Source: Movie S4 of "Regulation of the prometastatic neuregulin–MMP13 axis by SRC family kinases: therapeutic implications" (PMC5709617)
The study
The authors work with human breast cancer cell lines and mouse xenografts. They add neuregulin (NRG), a growth factor that activates HER receptors, and test how dasatinib, a clinically approved tyrosine kinase inhibitor, affects the cells' signalling and behaviour.

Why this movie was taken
It is one of four wound healing movies of MCF7 cells: unstimulated, NRG alone, dasatinib alone, and dasatinib plus NRG. This one is dasatinib plus NRG. A confluent monolayer was scratched with a pipette tip to make a cell-free area, exposed to dasatinib for 3 h (1 µM is the paper's usual dose), then given NRG (usually 10 nM). Single panel, greyscale images from an inverted microscope; no fluorescent marker is described. The methods say images were captured every 2 h after NRG, for at most 48 h; the movie has 19 frames, with no printed clock or scale bar, so its exact duration is unsure.

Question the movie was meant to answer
What do the cells and the wounded area do over time when NRG is added after dasatinib?

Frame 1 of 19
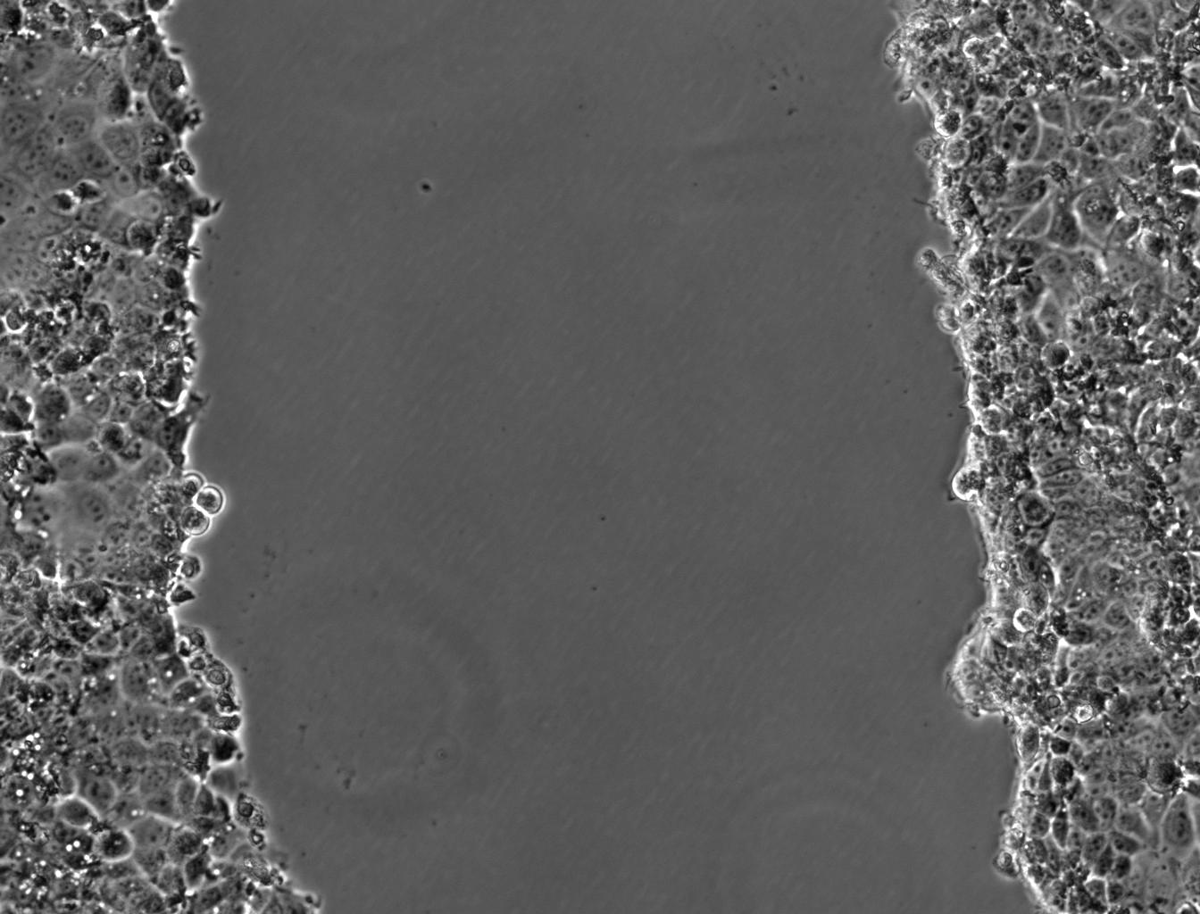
MCF7 cells are luminal breast cancer cells that keep an epithelial habit, growing as cohesive sheets joined by E-cadherin contacts. A scratch frees one side of the border cells, which normally flatten, extend actin-rich lamellipodia, build and release integrin adhesions, and pull their neighbours into the gap. Neuregulin strengthens this drive in other work: it binds HER3 or HER4, which pair with HER2 and signal through PI3K–Akt, ERK and Src-family kinases. Dasatinib blocks Src-family kinases and Abl, among others, and lowers FAK phosphorylation in MCF7 cells (PMC2713704), so it probably impairs adhesion turnover and protrusion. The experiment asks whether neuregulin can still mobilise a sheet already exposed to the drug.

At the start, the wound is wide open and essentially cell-free, with two dense sheets facing each other. Inside them, flat cells with visible nuclei and tight borders lie among crowded, granular, thicker areas. The border cells are compact, and the bright phase halo along them suggests a thick, steep margin rather than thin spreading lamellae; only short spikes and one blunt bulge project. The rounded, refractile cells at the edge are probably loosened or injured by the pipette tip. Migration cannot be judged yet. The unstimulated companion movie begins with a similarly compact, steep margin, so this shape does not by itself report dasatinib.

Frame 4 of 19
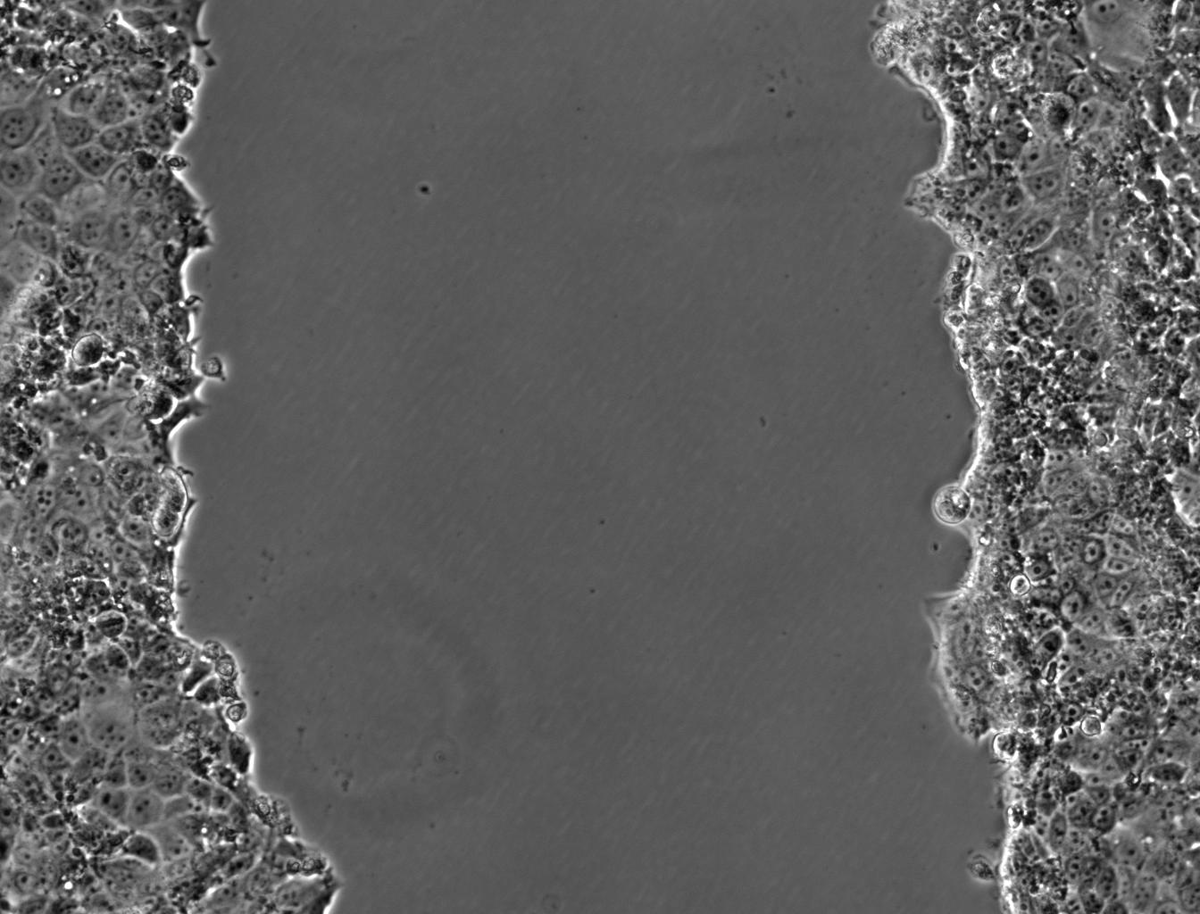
The sheets are alive and remodelling, but the border cells are not advancing together: the wound has lost only about 2% of its area, roughly 6 h on if frames are 2 h apart. Protrusion is confined to a few places. The blunt bulge on one margin has flattened into a thin, multicellular sheet with pointed corners, most of it spreading by the third frame and then stalling, and a second small lobe has pushed out further along. Between these, the edge has drawn into smooth concave arcs, some slightly set back. That shape suggests tension along the margin, probably actomyosin pulling between the few cells that grip the substrate.

Most of the margin remains steep and bright, which makes fresh scraping a weaker explanation. Generally slow MCF7 migration does not explain it either: by the same frame the companion wounds have closed by about 9% without stimulation and about 39% with neuregulin alone, against 1% with dasatinib alone. Dasatinib limiting Src-dependent protrusion and adhesion turnover fits best, though this movie does not report Src activity. Behind the edge, more cells look flat with clear nucleoli, so spreading within the sheet continues with almost no closure.

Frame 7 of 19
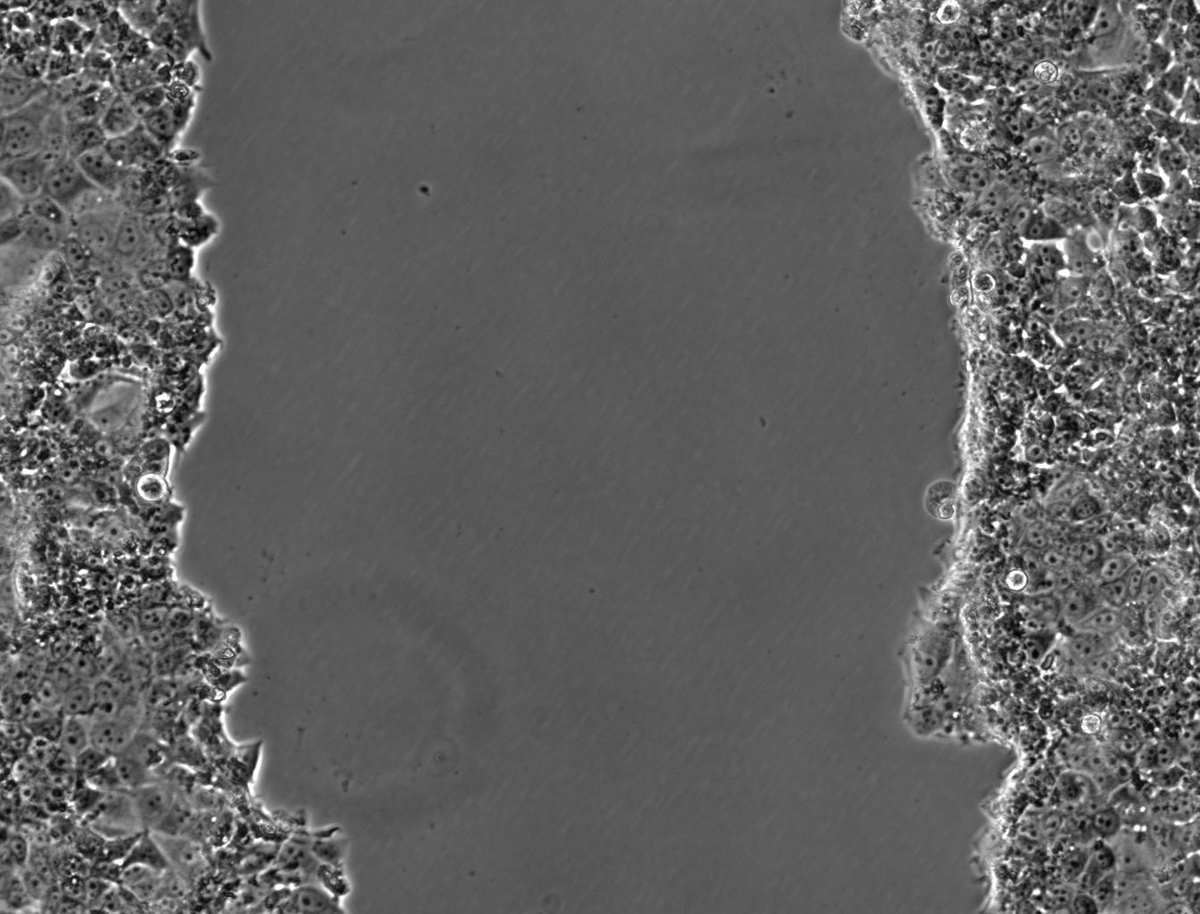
The border cells have not lost the ability to move: along one margin the sheet creeps into the wound, though the gap narrows only slightly. The flat lobe has pushed further out, mostly up to the sixth frame, and then slowed, so the stall I described was only a pause. Its cells are thin enough to show nuclei, and the steep rim now lies behind them. They are spreading on the substrate while the crowded cells behind lag.

On the same margin, the concave arcs have straightened as thin cell edges spread into them. Crawling is visible there; contraction along the rim may help, as in other epithelia. The opposite margin stays thick and spiky with smaller, uneven gains. Since both share the same medium, crowding, injury or local adhesion probably sets where cells can spread, on top of any dasatinib effect.

The rounded, vacuolated cell at the edge has lost contrast without visibly spreading, and is probably degenerating.

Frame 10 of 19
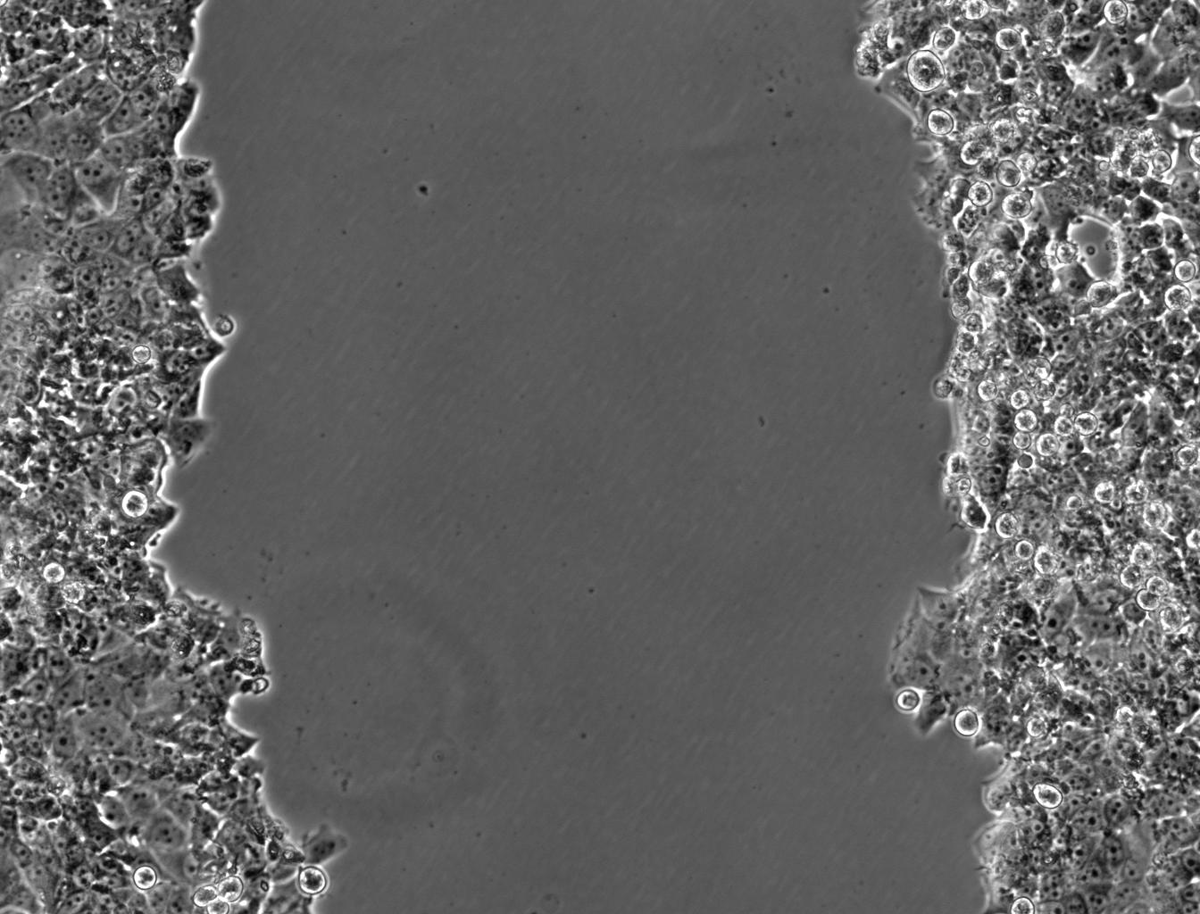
The sheet on the creeping side is now losing attached cells faster than its border gains ground. Rounded, refractile cells are few at frame 8, cluster at frame 9 and stud that sheet by frame 10, far more densely than the opposite one. Neuregulin-driven mitosis could round cells up, but most look granular or vacuolated, without clear metaphase plates or a wave of daughter pairs, and they accumulate over frames. I therefore favour detachment and early death, though some may be dividing. Dasatinib weakening Src/FAK-linked adhesion and survival signalling could contribute; crowding or scrape damage may explain the unevenness.

Cell contacts are also failing within this sheet: a small clear gap enlarges and a second opens beside it at frame 9, probably pulled apart by tension. By frame 10 the larger gap remains, while cells, one of them rounded, cover the smaller one, so the sheet can still patch part of the damage.

Neuregulin has not produced coordinated closure. The flat lobe's tip gains slightly while its lower flank draws back beside rounded cells, and the opposite margin advances in places and retracts in others, so the wound barely narrows.

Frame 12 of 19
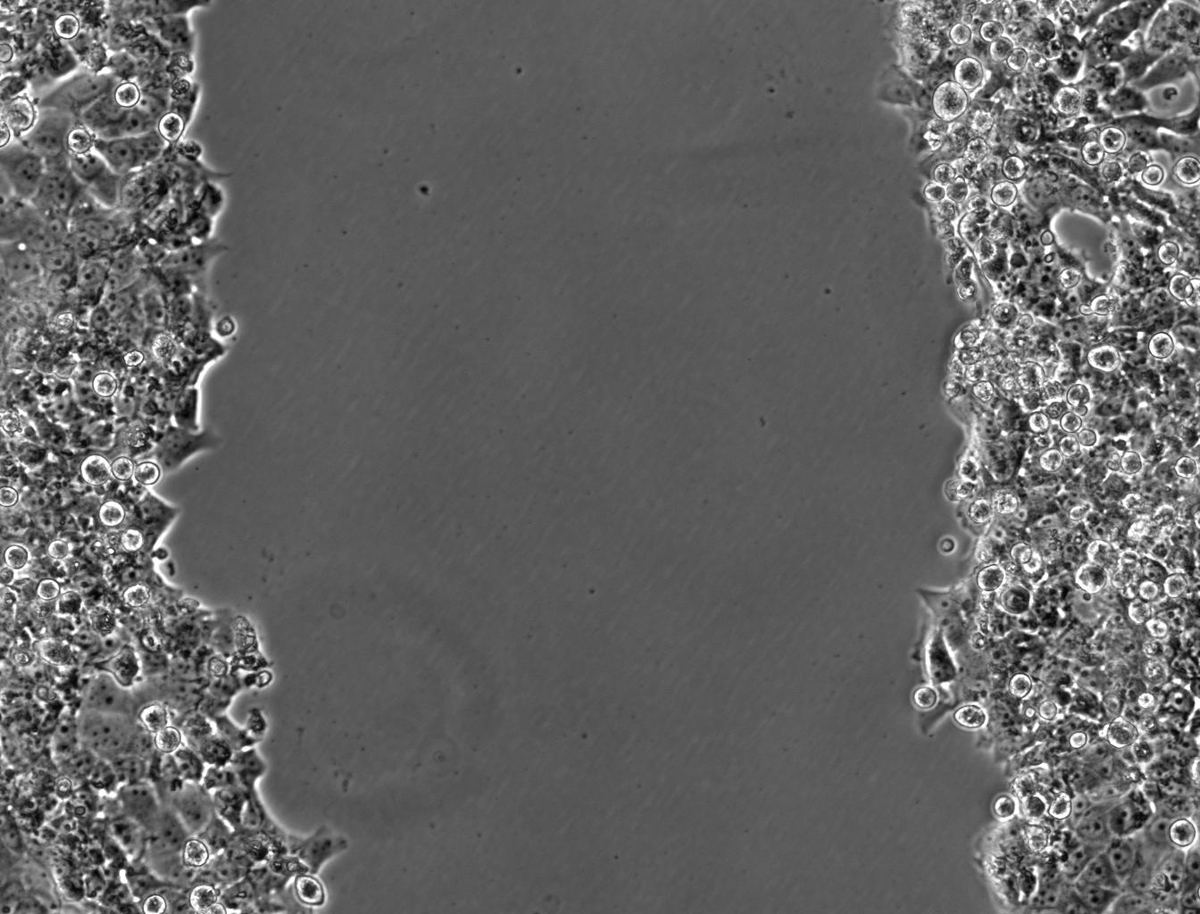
The retreat is spreading: both sheets are now shedding cells, and the best-spread part of the border has partly given way. The flat lobe holds through frame 11, then by frame 12 its outer edge withdraws by less than a cell length, leaving a dark spindle cell and thin strands at the front, with a thin film containing nuclei behind them. Its border cells probably lost adhesion, or contracted more strongly than their contacts could resist. The same sheet also draws back near its upper end, so the wound widens locally; the opposite margin gains only small spikes.

That opposite sheet, nearly clear at frame 10, is dotted with rounded cells by frame 12. This delayed appearance weakens a purely local scrape-damage explanation and favours a shared stress. Dasatinib is the likelier source than ageing medium, because sheets without the drug, with or without neuregulin, stay mostly flat at this frame, whereas the dasatinib-only sheet also carries scattered rounded cells. Some rounded cells beside the lobe stay rounded across all three frames, longer than mitosis usually lasts if frames are 2 h apart, which supports detachment or death; other cells may be dividing.

The internal hole is wider at frame 11 and then holds its size, so it is not tearing open steadily. Near it, cells elongate around another gap, suggesting tension.

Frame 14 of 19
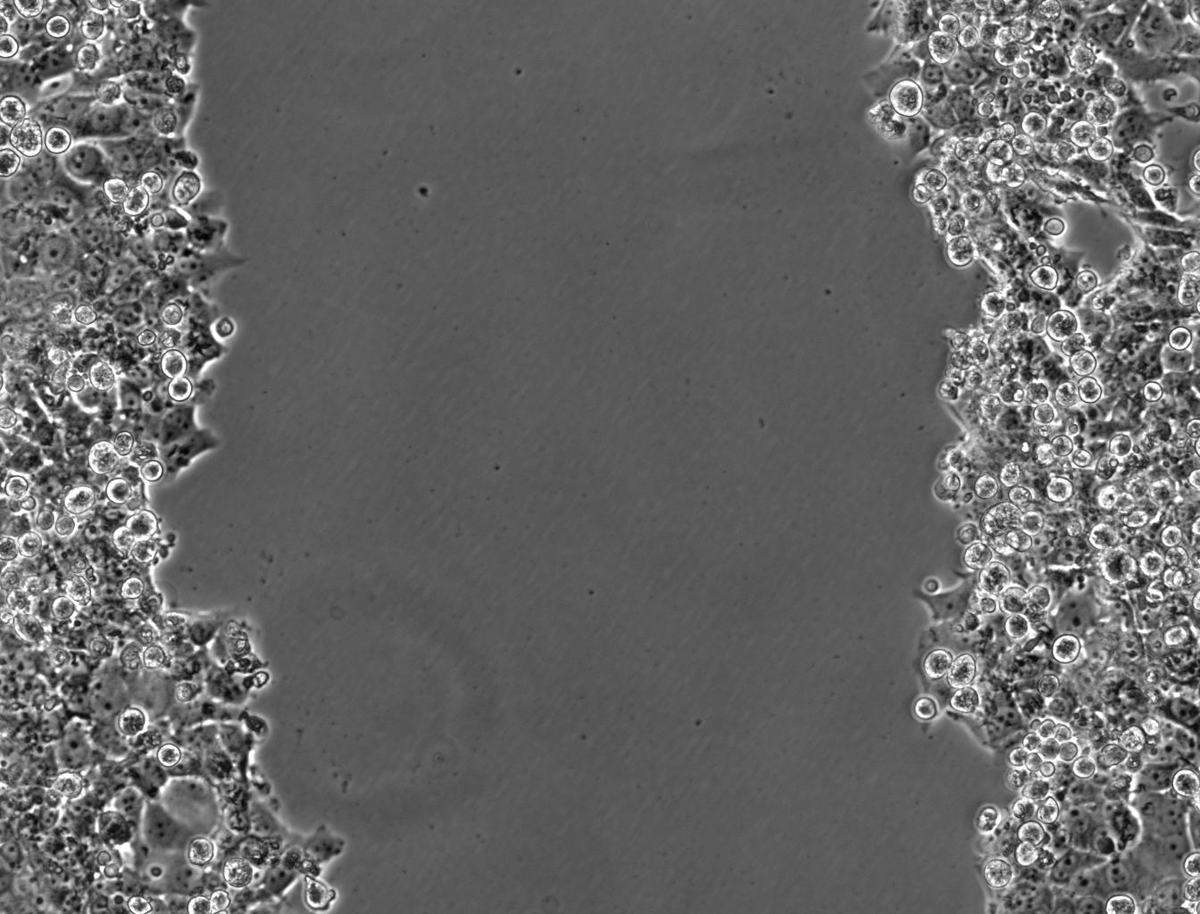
Rounding and loss of firm attachment now dominate both sheets. On the margin opposite the lobe, one pointed border cell retracts beside dark bleb-like fragments and rounded cells occupy that stretch by frame 14, while the pointed cell just above it keeps its place; on the lobe side, rounded cells pack into clusters. Many are granular, and one ragged cell at the upper border looks blebbed, which fits apoptosis or injury, though phase contrast alone cannot confirm it. A few adjacent pairs could be daughters, so neuregulin may still support some division.

Migration is not abolished. The upper border of the lobe side edges forward again, and a thin film still spans the place where the lobe front drew back. The dark spindle cell is gone by frame 13, with two rounded cells in its place; division or rounding of neighbours could explain this.

The internal hole enlarges to about twice its frame 12 area by frame 14 and changes shape beside elongated cells, probably under uneven tension. Local gains offset losses, leaving the wound nearly as wide as before.

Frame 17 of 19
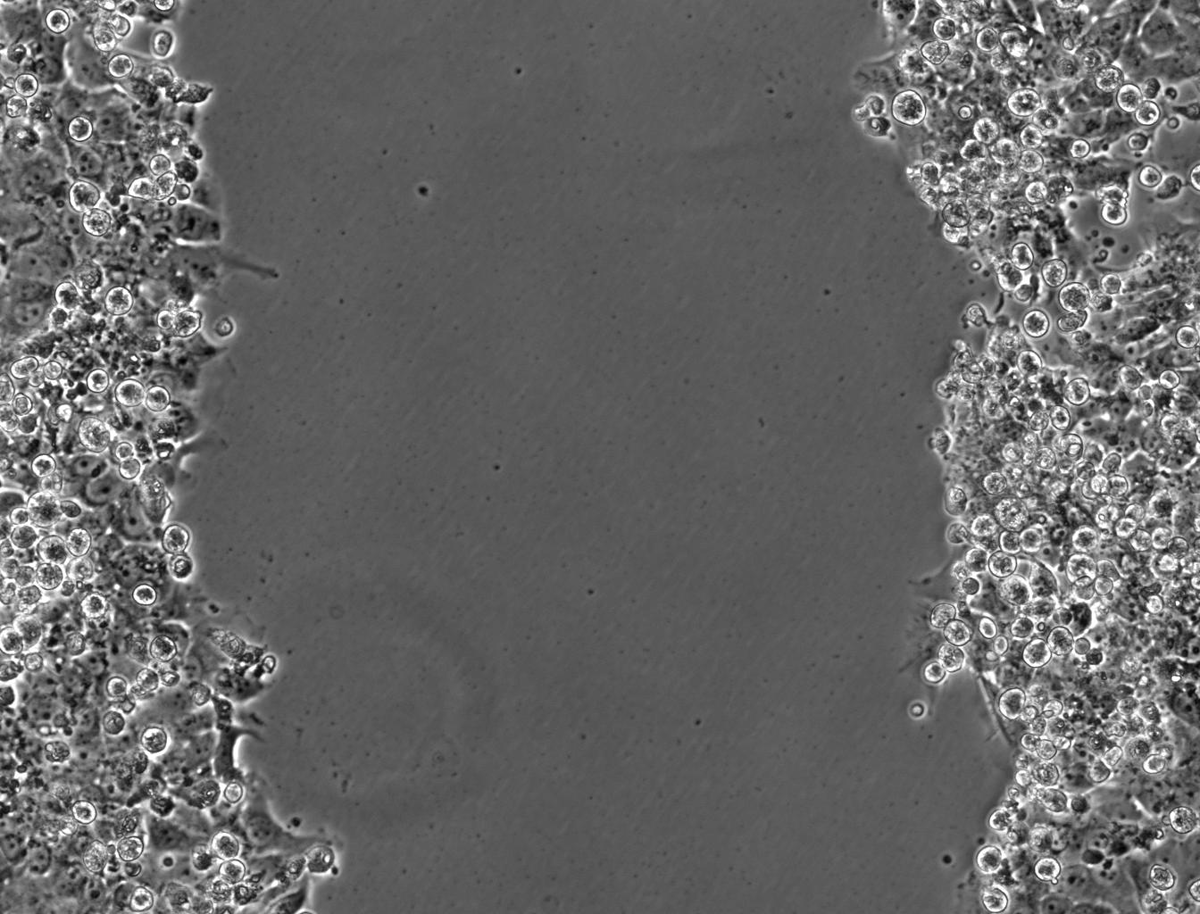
The border cells still extend and re-spread, but these actions stay isolated and local retraction cancels them. Opposite the lobe, one border cell stretches its point frame by frame into a process about a cell long, yet its neighbours do not follow as a broad lamella. Further down, part of the stretch previously taken over by rounded cells fills with flat cells showing nuclei, so that loss was partly reversible, although rounded cells remain at its lower end. Another pointed cell thins to a forked process by frame 16 while its tip keeps its hold, and lower still dark elongated cells lie along a concave edge, probably under tension.

The lobe side is more fragile. A thin, spiky film persists, but below it the sheet withdraws by frame 17, leaving a taut strand and a rounded cell stranded in the wound, consistent with adhesion failing under contraction. Rounded cells crowd further inside, and the internal hole stays open, now holding debris and rounded cells.

The cells thus keep protrusive machinery but lack sustained, collective traction. Dasatinib limiting adhesion signalling could explain this; cell loss would also contribute.

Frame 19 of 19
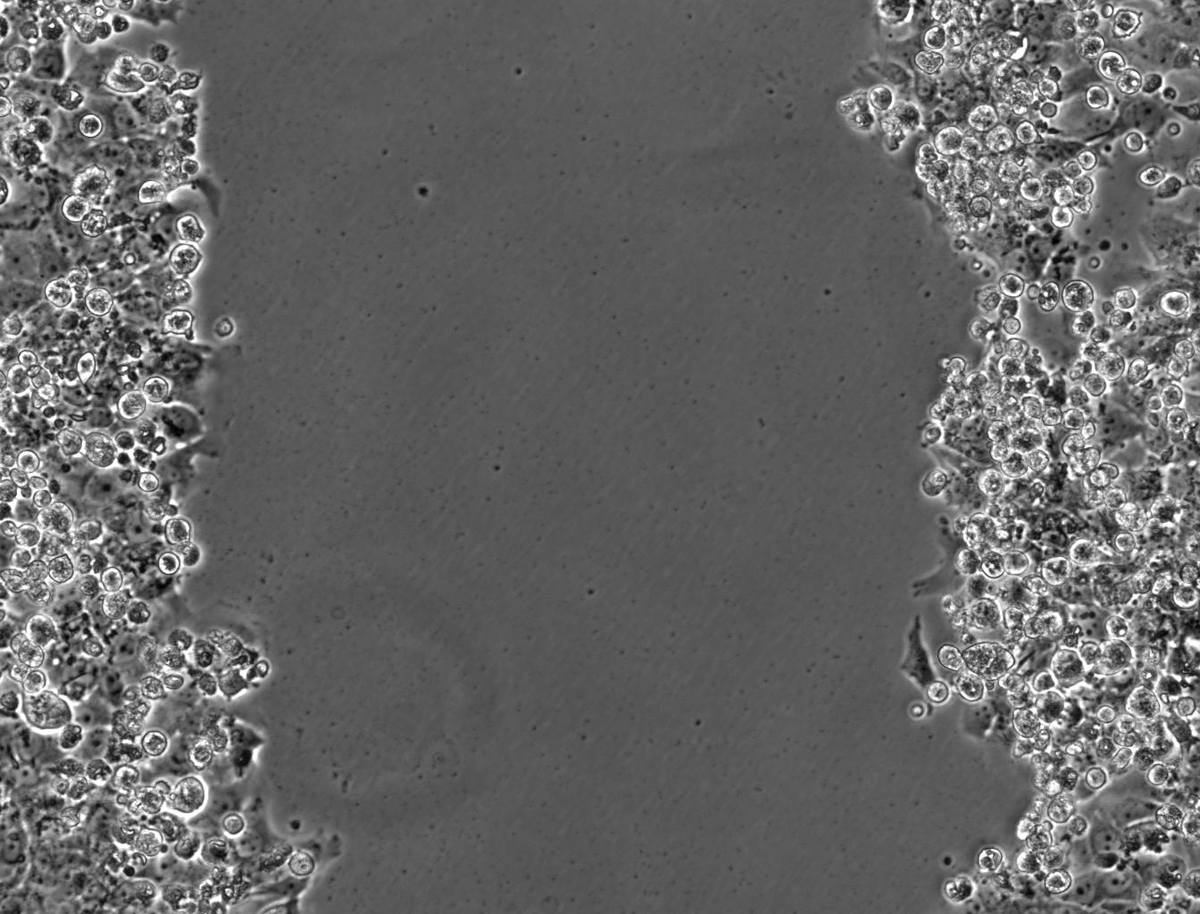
The sheets end the movie still failing to close the wound, because border cells that reach out cannot hold their place or bring neighbours along. Opposite the lobe, the cell with the long process withdraws it by frame 18, and rounded cells line that part of the border by frame 19. Further down, flat cells with nuclei persist where the border had recovered and a thin film spreads beside them, so losses and small gains still coexist. Lower still, dark cells along the concave edge bulge outward again.

On the lobe side, the thin film breaks up and the taut strand disappears by frame 18, leaving a dark spindle cell separated from the sheet. It barely moves by frame 19, so this looks like lost cell contact rather than productive single-cell migration. The older internal hole abruptly joins the gap beside it by frame 18, making a much larger clearing, and a second gap opens near the border, so the sheet is now breaking up from within. Swollen, vacuolated bodies among the rounded cells suggest continuing damage.

Neuregulin has not produced sustained closure after dasatinib: the wound is only about 4% smaller than at the start. The companion wounds closed by about 32% without stimulation and almost completely with neuregulin alone, but not at all with dasatinib alone, so the failure follows the drug. Weakened Src-dependent traction and survival probably contribute, though the movies do not report signalling.

